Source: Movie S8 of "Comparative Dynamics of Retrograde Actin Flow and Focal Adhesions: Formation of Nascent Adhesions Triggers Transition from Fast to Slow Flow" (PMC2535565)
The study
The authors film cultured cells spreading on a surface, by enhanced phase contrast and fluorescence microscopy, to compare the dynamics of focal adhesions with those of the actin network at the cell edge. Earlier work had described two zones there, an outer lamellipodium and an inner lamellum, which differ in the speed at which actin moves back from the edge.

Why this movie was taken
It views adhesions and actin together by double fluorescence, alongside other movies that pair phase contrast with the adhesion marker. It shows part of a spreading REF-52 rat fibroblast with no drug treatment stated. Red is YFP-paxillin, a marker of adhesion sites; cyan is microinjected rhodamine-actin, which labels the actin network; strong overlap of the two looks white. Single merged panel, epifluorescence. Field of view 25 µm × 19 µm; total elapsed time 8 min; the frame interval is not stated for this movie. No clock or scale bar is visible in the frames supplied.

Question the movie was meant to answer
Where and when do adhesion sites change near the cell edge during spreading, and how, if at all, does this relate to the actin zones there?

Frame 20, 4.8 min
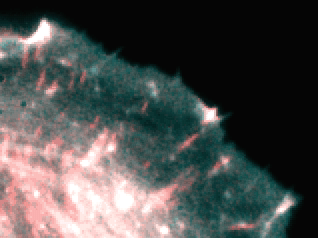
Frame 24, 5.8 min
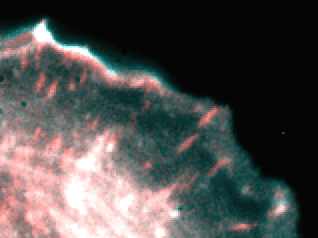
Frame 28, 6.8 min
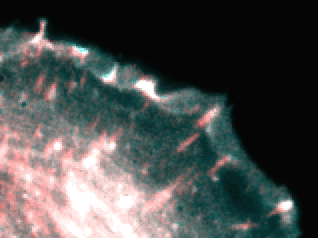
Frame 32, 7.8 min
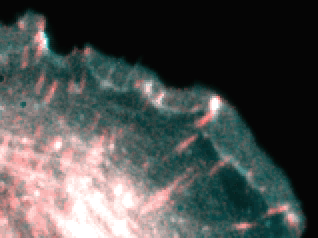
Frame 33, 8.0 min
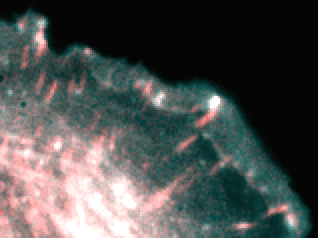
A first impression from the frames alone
The zone border runs from the inner end of one adhesion to the outer part of another, through the gap in the adhesion row. Seen: at 5.2-5.5 and 6.8-8.0 min the sharp border meets the bars' axis in the short gap between the inner and corner bars, then runs almost straight to the outer part of the flank bar. The corner bar therefore lies ahead of the border, in the sheet, while the flank bar lies mainly behind it. The notes say the border runs between contacts but not which end it uses. If adhesions set the border, the effective anchor on the corner bar would be its inner end. Alternatively, the border is held by the older contacts (inner bar and flank bar tips), and the corner bar has not yet captured it. Inference: capture of the border may need adhesion age or load, not mere presence.

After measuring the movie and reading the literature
Actin border meets one adhesion's inner end
Beside one adhesion in one spreading cell, the line between the outer and inner actin zones lies near the adhesion's rear end on one side and further forward on the other; the cause was not tested.

A spreading fibroblast has a thin outer sheet of fast-moving actin, the lamellipodium, and behind it a slower zone, the lamellum. The source paper argues that adhesions set the line between them. The first reader noticed that on one flank the line seems to use the rear of one adhesion and the front of the next. What follows concerns one corner adhesion in one cell; the speckle map and adhesion-age test that the explanation needs could not be run here.

The layout is real. Along the bars' common axis, the inner and corner bars are separated by about 0.9 µm and barely move for three minutes. Beside the corner bar on the flank side, the actin step lies at or behind its inner end in 11 of 12 frames, and moves into the gap in the last two. Toward the flank bar the line starts near mid-bar and comes within 0.2-0.4 µm of the outer end only in frames 31-33, so 'almost straight' holds only late. The step exceeds variation within the sheet in frames 28-33 and drift is negligible. One actin feature moved along the corner bar at about 2.8 µm/min and stalled near its inner end; a second could not be linked. Some edge readings jump to ruffles further out.

The reading that the bar lies ahead of the border is half the story. On its other side the border is further forward in 12 of 12 frames. That forward level is local: farther along it drops back level with the flank side, so a small neighbouring contact may account for it. The simplest account is geometric, a chain of segments hung between neighbouring adhesions. The authors describe such an inward-bowed line without saying which end it meets.

The idea that capture needs age or load is untested. Ruffles hide when the lasting corner bar formed, and the authors argue maturation is unnecessary. Older bars holding the line fits frames 32-33 but not 28-30, and blur prevents a firm choice.

Of four other movies viewed, S6 gives a partial repeat: the dark band lies along the inner half of one new adhesion in 11 of 11 frames, but similarly on both sides in most frames, and it meets the older adhesion somewhat inside its tip. S7 is ambiguous; S5 and S9 cannot test it. Later work reports that thin adhesions in lamellipodia need not disturb flow. This is a real but small detail of a known relation.

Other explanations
1. Older contacts hold the border, corner bar not engaged (about 20%). For: frames 32-33, line in the gap and near the flank bar's outer end. Against: frames 28-30 lie at the corner bar's inner end, about 10 px ahead of the inner bar's tip; a border does lie beside the bar on its other side. Age difference is unproven: paxillin was strong at the corner site from about frame 15, but confounded by ruffles.
2. A passing arc or ruffle base (about 12%). For: a bright line rides on the border in frames 32-33 and it shifts inward 3-6 px. Against: dark-zone step persists in frames 26-33 while the sheet protrudes.
3. Blur or folded sheet over the corner bar (about 8%). For: white saturated ruffles, epifluorescence. Against: the offset from the outer tip, about 24 px (1.9 µm), far exceeds blur. Blur does prevent firmly separating the bar's inner end from mid-gap.

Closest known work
Nearest: PMC2535565 (opened, source). Same border, adhesion pinning and inward-bowed segments. Left as new: the end-specific position and the two levels on one bar, n=1.
PMC10733299 (opened at passages): thin elongated adhesions in XTC lamellipodia do not locally interfere with flow; actin slows within 0.5 µm of the outer edge of mature ones (citing an earlier speckle study not found in the index). Same: an adhesion can lie in a fast sheet. Differs: cell type, coating, no border geometry.
PMC8553091 (opened at passages): filament model with arcs at the lamellipodium rear near adhesions; does not ask which end.
PMC12642665 (opened at passages): adhesion growth model; border distance is imposed.
PMC4167701, PMC8266394, PMC3726642: search results only, not opened.

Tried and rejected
Cross-correlation flow in the sheet: mixed signs, not used. Gradient maximum alone: jumps to ruffles, so half level was added; the jumps are listed above. Border against adhesion age: rejected, the corner bar's birth is hidden by saturation. S7 as a test of which end: the band spans roughly x=105-160, both ends of the bar, so the choice of edge decides the answer.

